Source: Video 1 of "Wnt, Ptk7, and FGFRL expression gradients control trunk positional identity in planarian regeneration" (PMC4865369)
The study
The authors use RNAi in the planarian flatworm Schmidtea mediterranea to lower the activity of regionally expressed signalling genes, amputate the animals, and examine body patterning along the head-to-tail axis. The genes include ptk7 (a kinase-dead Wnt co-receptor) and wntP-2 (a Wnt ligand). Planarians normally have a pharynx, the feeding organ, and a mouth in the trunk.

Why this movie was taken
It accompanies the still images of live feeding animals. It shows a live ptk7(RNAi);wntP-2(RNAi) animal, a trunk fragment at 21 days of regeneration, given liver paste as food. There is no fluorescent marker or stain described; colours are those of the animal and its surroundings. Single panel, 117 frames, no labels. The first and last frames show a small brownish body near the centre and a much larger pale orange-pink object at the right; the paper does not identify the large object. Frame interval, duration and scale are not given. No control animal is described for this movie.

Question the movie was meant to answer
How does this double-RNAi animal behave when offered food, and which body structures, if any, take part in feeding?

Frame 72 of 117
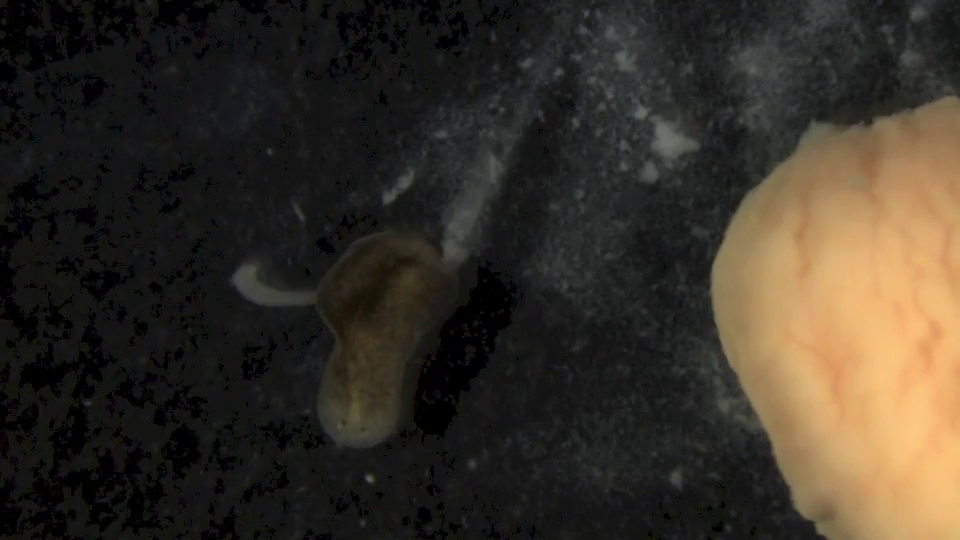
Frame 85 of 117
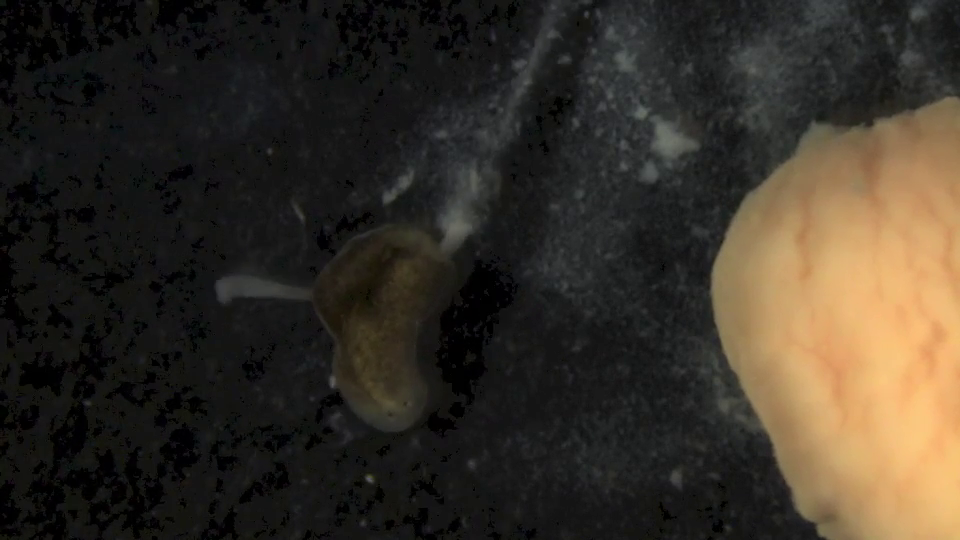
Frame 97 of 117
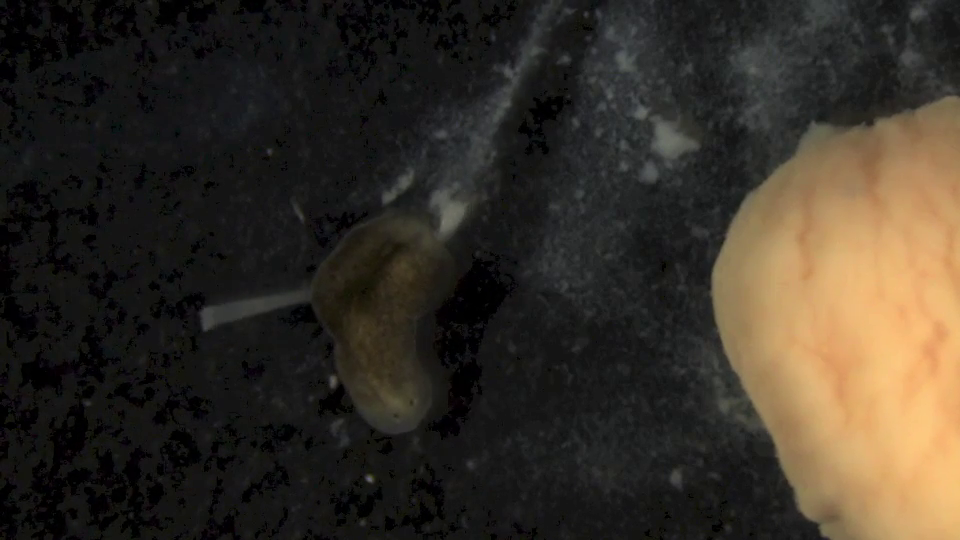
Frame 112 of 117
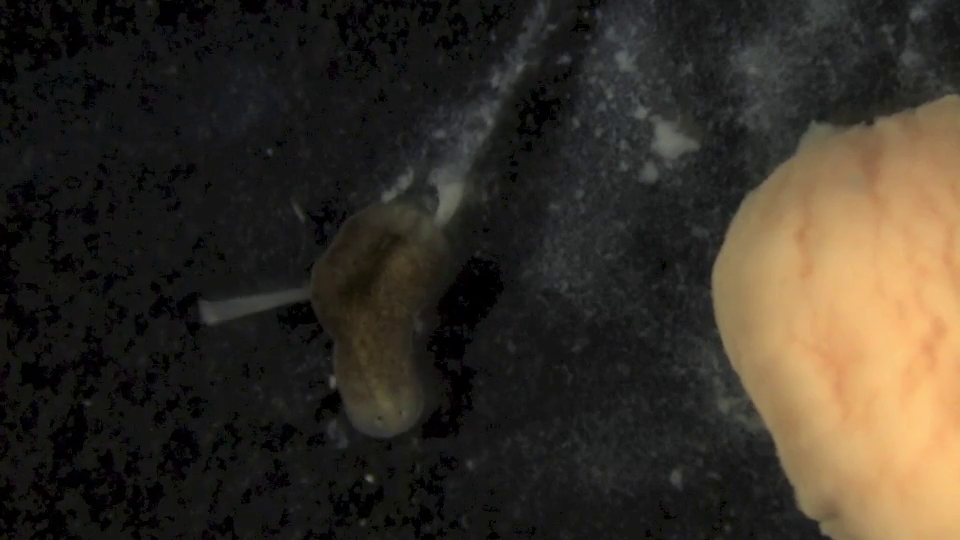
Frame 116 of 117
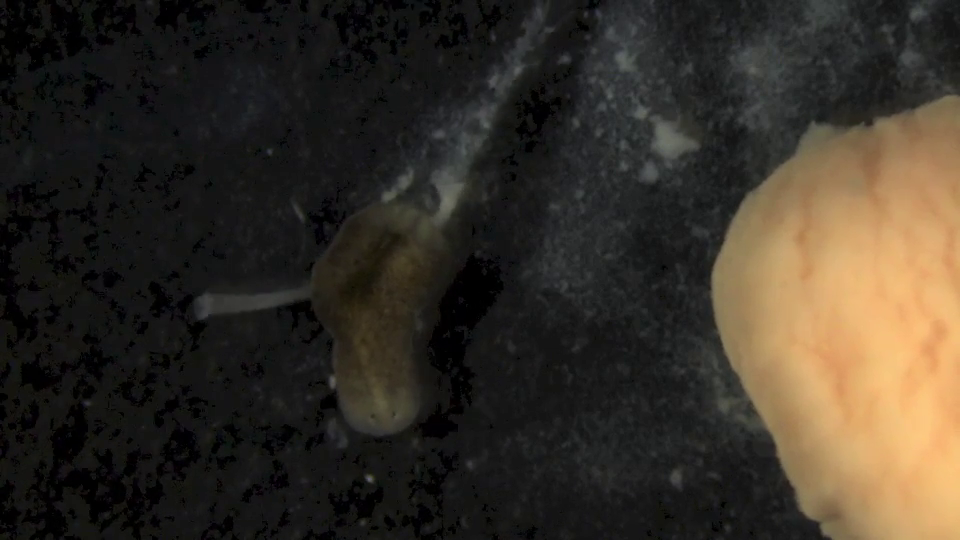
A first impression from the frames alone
One pharynx keeps searching while the other holds the food, and the searching one is withdrawn alone. From frame 72 the second tube stays on the liver trail while the first curls tailward (72-77), extends straight (83-90), hooks headward (93), re-extends and bends again, touching no obvious food. At frame 117 only a stub of the first remains and the second is still on the trail. In a one-pharynx animal, food contact would be expected to end the search. Here contact at one organ does not quiet the other, so search and ingestion may be controlled locally in each tube. Independent searching by extra pharynges is reported for wntP-2 RNAi. The continued search during the other tube's food contact, and the one-sided withdrawal, are the details worth testing.

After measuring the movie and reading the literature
One feeding tube probes while the other feeds
In one flatworm that grew a second feeding tube, one tube kept bending and reaching over nearly food-free ground while the other touched a strand of food; this fits the independent food searching already reported for such worms, and the clip cannot show whether the two tubes are controlled separately.

The claim about control cannot be tested here: no nerve cut, no one-tube food offer, no control animal, one animal. What follows is behaviour only.

The animal has two pharynges out: one on the left flank, one on the right near the tail. Figure 2D appears to show it at about frames 72-78, with the left tube marked as original and the right as ectopic.

The probing is real. In 3 of 3 frame runs after the right tube meets a pale food strand, the left tube curls tailward, straightens, hooks headward and re-extends. Its tip travels 145, 122 and 122 px for net shifts of 20-32 px, with clear reversals in every run and none in the run before contact, when it was still emerging. The floor shifts by about 0.5 px at most. At frame 117 the left tube is a stub and the right is on the strand.

Four facts weaken the reading. First, eight of the nine largest body jumps fall at frames 15, 30, 45, 57, 72, 87, 102 and 117. Capture of the strand and left withdrawal both fall on jumps, so neither act is seen; one-sided withdrawal rests on 1 frame. Second, the ground was not always bare: the left tube earlier worked a particle patch that then faded, while the right was out off visible food. Third, both tubes were in or nearly in at 50-56 and out again at 57-59, which suggests a shared drive, though it happened once. Fourth, ingestion by the right tube is not measured. Strand features drift mouthward, but block shifts disagree, brightness loss is small in a wide box, and contact after about frame 90 is by eye because my automatic measure failed.

The best reading is two working tubes probing by local contact within one animal's feeding state. One brain sending two commands would look the same, and unseen fine food at the left tube is not excluded.

The core is in print. Scimone et al. 2016 report that double-pharynx animals projected both pharynges at once and that each showed independent food searching, on opposite sides or in different directions. The source paper reports both tubes feeding. What is left is a detail, expected from that statement: search continues in one tube during the other's food contact. A test would use many timed animals, dyed food at one tube, and stroke counts in the other.

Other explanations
1. The left tube is also eating fine residue after 72. For: earlier particle patch; swept ground 19.4 to 17.8. Against: no visible particle motion, and control areas drift by 0.1 to 4.0. About 0.2; not excluded, and it would refute the finding by its own test.
2. Central command sends each tube a different action. For: near-joint withdrawal and re-emergence, 1 event. Nothing here separates it from local control.
3. Frame 117 is ordinary withdrawal with a body shift, not one-sided control. For: a jump and body shift at 116-117, and an earlier left stub with the right out at 36-44. About 0.5; 1 frame cannot decide.
4. Passive motion from body or water. Against: the left tube curls and hooks while the body moves little. About 0.05.
5. Image artefact. Against: tip paths of 122-145 px against about 0.5 px floor shift. Under 0.03 for probing; the timing of capture and withdrawal is affected by jumps.

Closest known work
Nearest: PMC4865367 (Scimone et al. 2016; passages opened). ndl-3;wntP-2 and wntP-2 RNAi animals 'simultaneously projected both pharynges and each pharynx displayed independent food searching behavior, such as on opposite sides of the animal or in different directions' (their Fig 3D, Video 1; neither was viewed). Same: two tubes out, separate search, both able to feed. Left as new: search in one during the other's food contact (1 animal, 3 runs), in a ptk7;wntP-2 animal; one-sided withdrawal (1 frame). Source PMC4865369 (opened): both pharynges feed. PMC4661829 (opened): Wnt RNAi duplicates the pharynx; no two-tube feeding in the passages read. PMC3985184 (opened): pharynx has a neural network and an inferred sensory role; one pharynx. PMC6836377, PMC8219383, PMC12890251 opened: nothing on two-tube behaviour in the passages returned. PMC7141827, tried from memory for autonomous behaviour of the isolated pharynx, was not available: a lead only.

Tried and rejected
Left-tube segmentation by threshold, tophat and the first column tracer lost the tube in many frames; only the tracer of a check, which agrees with the images, is used, and its frame 117 tip is spurious. The first reversal counter was faulty (returned 0 everywhere) and was replaced by one that passed a self-test. Automatic contact measure for the right tube: failed after about frame 90. Fixed-line kymograph missed the swinging strand; the ridge-following one is used. Fixed tube box brightness fell 82.8 to 39.7 as the tube end moved up out of it; not used. Phase correlation of strand blocks was inconsistent, so no inflow speed. Clearing of swept ground after 72 is not above control drift. Earlier trail sum, 383 to 328, is withdrawn as support: most of it shrinks in a wider box. Searches 18-20, 22, 24-26, 29, 36 found no paper closer than PMC4865367.

